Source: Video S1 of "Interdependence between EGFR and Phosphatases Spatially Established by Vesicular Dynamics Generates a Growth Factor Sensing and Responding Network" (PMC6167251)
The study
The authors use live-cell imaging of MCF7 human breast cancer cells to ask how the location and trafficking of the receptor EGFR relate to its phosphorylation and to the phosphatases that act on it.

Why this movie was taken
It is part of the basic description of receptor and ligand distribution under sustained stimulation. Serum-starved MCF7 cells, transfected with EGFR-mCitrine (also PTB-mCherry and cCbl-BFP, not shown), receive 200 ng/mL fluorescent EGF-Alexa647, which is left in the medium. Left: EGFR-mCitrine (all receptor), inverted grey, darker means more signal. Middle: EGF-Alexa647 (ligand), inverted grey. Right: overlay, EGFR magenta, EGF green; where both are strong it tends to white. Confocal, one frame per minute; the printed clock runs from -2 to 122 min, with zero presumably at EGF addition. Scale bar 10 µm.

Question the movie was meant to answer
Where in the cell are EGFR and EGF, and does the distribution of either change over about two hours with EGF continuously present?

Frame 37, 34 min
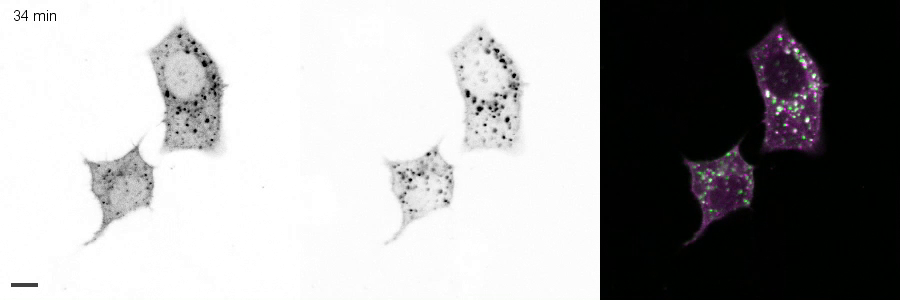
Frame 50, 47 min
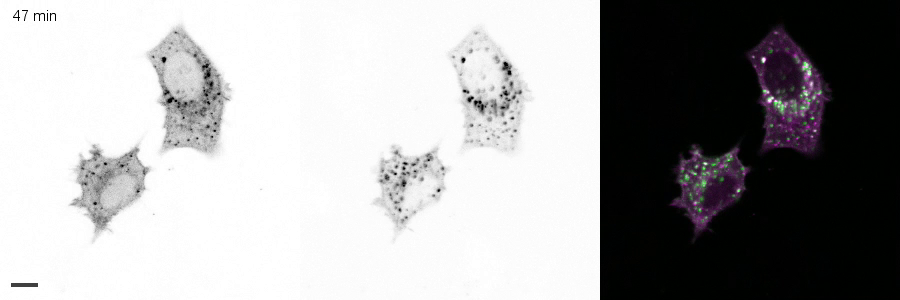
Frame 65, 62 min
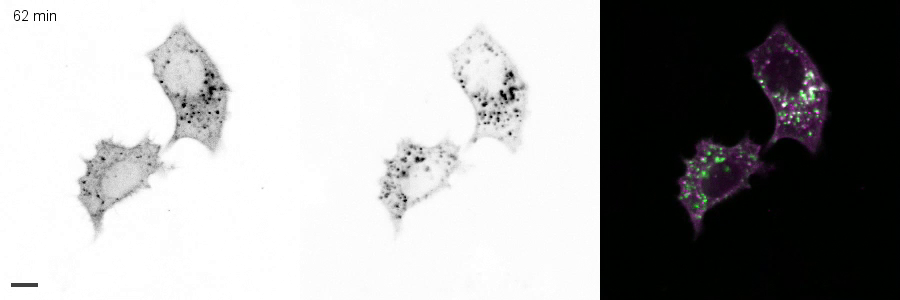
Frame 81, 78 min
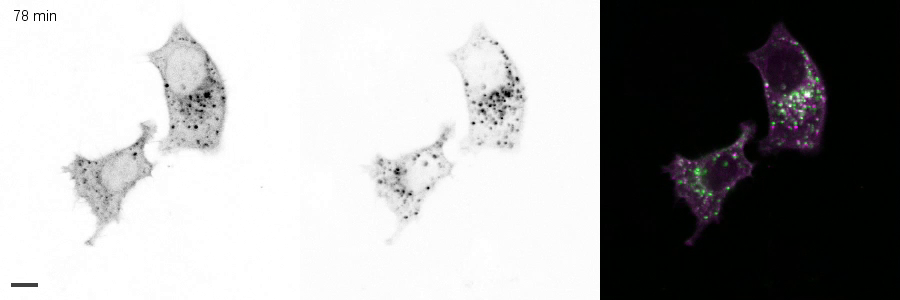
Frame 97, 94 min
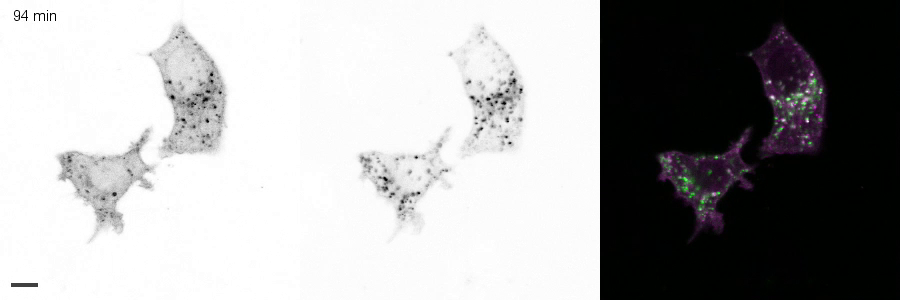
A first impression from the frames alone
Receptor and ligand signals part ways in one cell's endosomes but much less in its neighbour's. Seen: at 12-16 min both cells hold strong double-labelled endosomes. In the lower cell EGFR spots then become small and weak while EGF spots stay strong, so its late overlay is dominated by ligand spots. The upper cell keeps many double-labelled spots to about 119 min. The earlier notes put the lower cell's EGFR-to-EGF ratio about a quarter down by 32-34 min and about half down by the end. Established: mCitrine is more acid-sensitive than Alexa647, and the dye can outlast degraded EGF. Inference: the cells differ in acidification, receptor degradation, or return of receptor without ligand. Bleaching alone is unlikely because they share a field. The split begins as the lower cell finishes contracting, so cell state or cCbl-BFP level could set the endosomal route. cCbl and PTB levels are not shown.

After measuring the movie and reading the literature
Neighbouring cells lose tagged receptor from endosomes unequally
In two neighbouring cells the internal spots holding the growth factor EGF slowly lose the signal of its tagged receptor, and in this one pair of cells the loss goes further in the lower one; why is not shown.

What cannot be tested here comes first: no marker for acidity, late endosomes or cCbl, no 3D stack, and one sustained-EGF pair. Single-endosome tracking was run and was inconclusive. The cause is therefore inferred.

The question was whether receptor signal leaves ligand-filled endosomes further in one of two neighbours. It does in this pair. In bright EGF spots the ratio is 0.82 (upper) and 0.79 (lower) at 9-17 min, 0.59 and 0.39 at 29-54, 0.52 and 0.28 at 100-122. Changing threshold, local background, position or sharpness keeps the gap, as does allowing for channel delay. The lower cell's share of EGFR in spots falls while the upper's does not. Diffuse receptor does not fade more in the lower cell, so bleaching does not make the difference.

Several results cut the other way. Unclipped bright spots put the lower cell higher before 29 min and shrink the later gap to 0.87-0.65. Over all spots the lower cell is already 9% lower at 9-13 min, and the gap is 11-17% until 102 min. Receptor-selected spots show no gap. The upper cell also loses a third, so the contrast is one of degree. The last drop is mostly added ligand.

Ratios fall in 4 of 4 cells in two movies, one with partial recovery. The early split appears in 1 of 2 pairs; the pulse pair separates only after about 54 min.

The best reading, about 50%, is more advanced late-endosomal handling in the lower cell, with mCitrine dimmed or degraded while Alexa647 persists. It fits the bias to bright and, until about 100 min, inner spots. The main rival is geometry: the cell's footprint halves as the gap opens under a 2.5 um section, and its spots are later less sharp. Recycling is possible: diffuse EGFR rises more in the lower cell by 32 min, though its edge shows no extra gain. Unequal cCbl is plausible from related work but unseen.

The paper plots the common part: EGF/EGFR rises towards the nucleus (Fig 1F), with receptor falling and ligand persisting (Fig S1I/J). It reads the ratio as liganded fraction. I found no per-endosome or between-cell comparison there (checks included), nor in my searches. What is left is a modest new case of known receptor processing.

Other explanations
1. Geometry/focus, about 22%. The lower cell's footprint halves (9,590 to 4,376 px by 37 min) as the gap opens, and a 2.5 um section then samples other endosomes; spots per frame fall 81 to 42; lower-cell EGF spots are later less sharp. Against: sharpness-matched spots keep the gap (0.70, 0.62); it persists as the cell re-spreads; ratio and area are unlinked at 42-102 min (detrended r -0.01), while the weak links at 9-42 (-0.35) and 102-122 min (-0.40) have the wrong sign for contraction lowering the ratio.
2. Ligandless recycling more in the lower cell, about 15%. For: the paper reports it; diffuse lower-cell EGFR rises 52 to 66.7 by 32 min against 55.7 to 59.7, which fits receptor leaving spots but also rounding; edge EGF/EGFR falls in both cells (0.66 to 0.37; 0.61 to 0.41). Against: edge/interior EGFR shows no extra gain in the lower cell (0.59, 0.51, 0.64 vs 0.49, 0.52, 0.64).
3. Clipping, about 5% as sole cause: see unclipped bright spots. All unclipped spots at 34-43 min still give 0.82 vs 0.61.
4. Channel delay, about 3%: gap survives a 4-px search (0.84 vs 0.68 at 41-57 min).
5. Bleaching, under 3% for the difference: shared field, similar diffuse decline. It may add to the common fall, though edge EGF/EGFR falls rather than rises.
6. Late only: extra EGF-rich spots in the spreading cell; fresh uptake versus movement into the plane untested.

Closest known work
Nearest: PMC6167251 (source, opened). Same experiment and ratio; averaged maps already show EGF outlasting EGFR near the nucleus. Left as new: the endosome-level, cell-by-cell comparison, in one pair.
PMC4716840 (opened in passages): COS-7; ectopic c-Cbl speeds internalization, lowers recycling, leads to degradation. A possible cause; no neighbour comparison seen in the passages read.
PMC6533059 (opened in passages): extracellular pH-sensing EGFR tag reports acidic endosomes/lysosomes; shows acid exposure, not mCitrine loss.
PMC3447934 (opened in passages): EGF-quantum dots overlap LAMP-1 by about 30 min in A549 cells; ligand only.
PMC7889693 (opened in passages): dynein-driven perinuclear movement and endosome maturation; no receptor/ligand ratio seen.
PMC5546484 (opened, one passage): EGF-quantum-dot endosome processing.
PMC12563051 (abstract only): bafilomycin affects EGFR endocytosis differently in two cell types.

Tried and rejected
Single-endosome tracks: inconclusive, slopes include zero in both cells. Contraction as driver: no consistent link. Channel delay: gap survives; EGFR peak within 2 px of 55-80% of EGF spots vs 15-21% of random points. Threshold, background, position and sharpness variants: gap survives. Unclipped bright spots: gap reversed early and smaller later, counted against. EGFR-selected spots: no gap, counted against a general loss of receptor spots. Extra surface return in the lower cell: not seen in the edge band. Dropped from my first version: that all unclipped measures agree, that EGF sharpness is equal, and that the cells start equal by every measure.

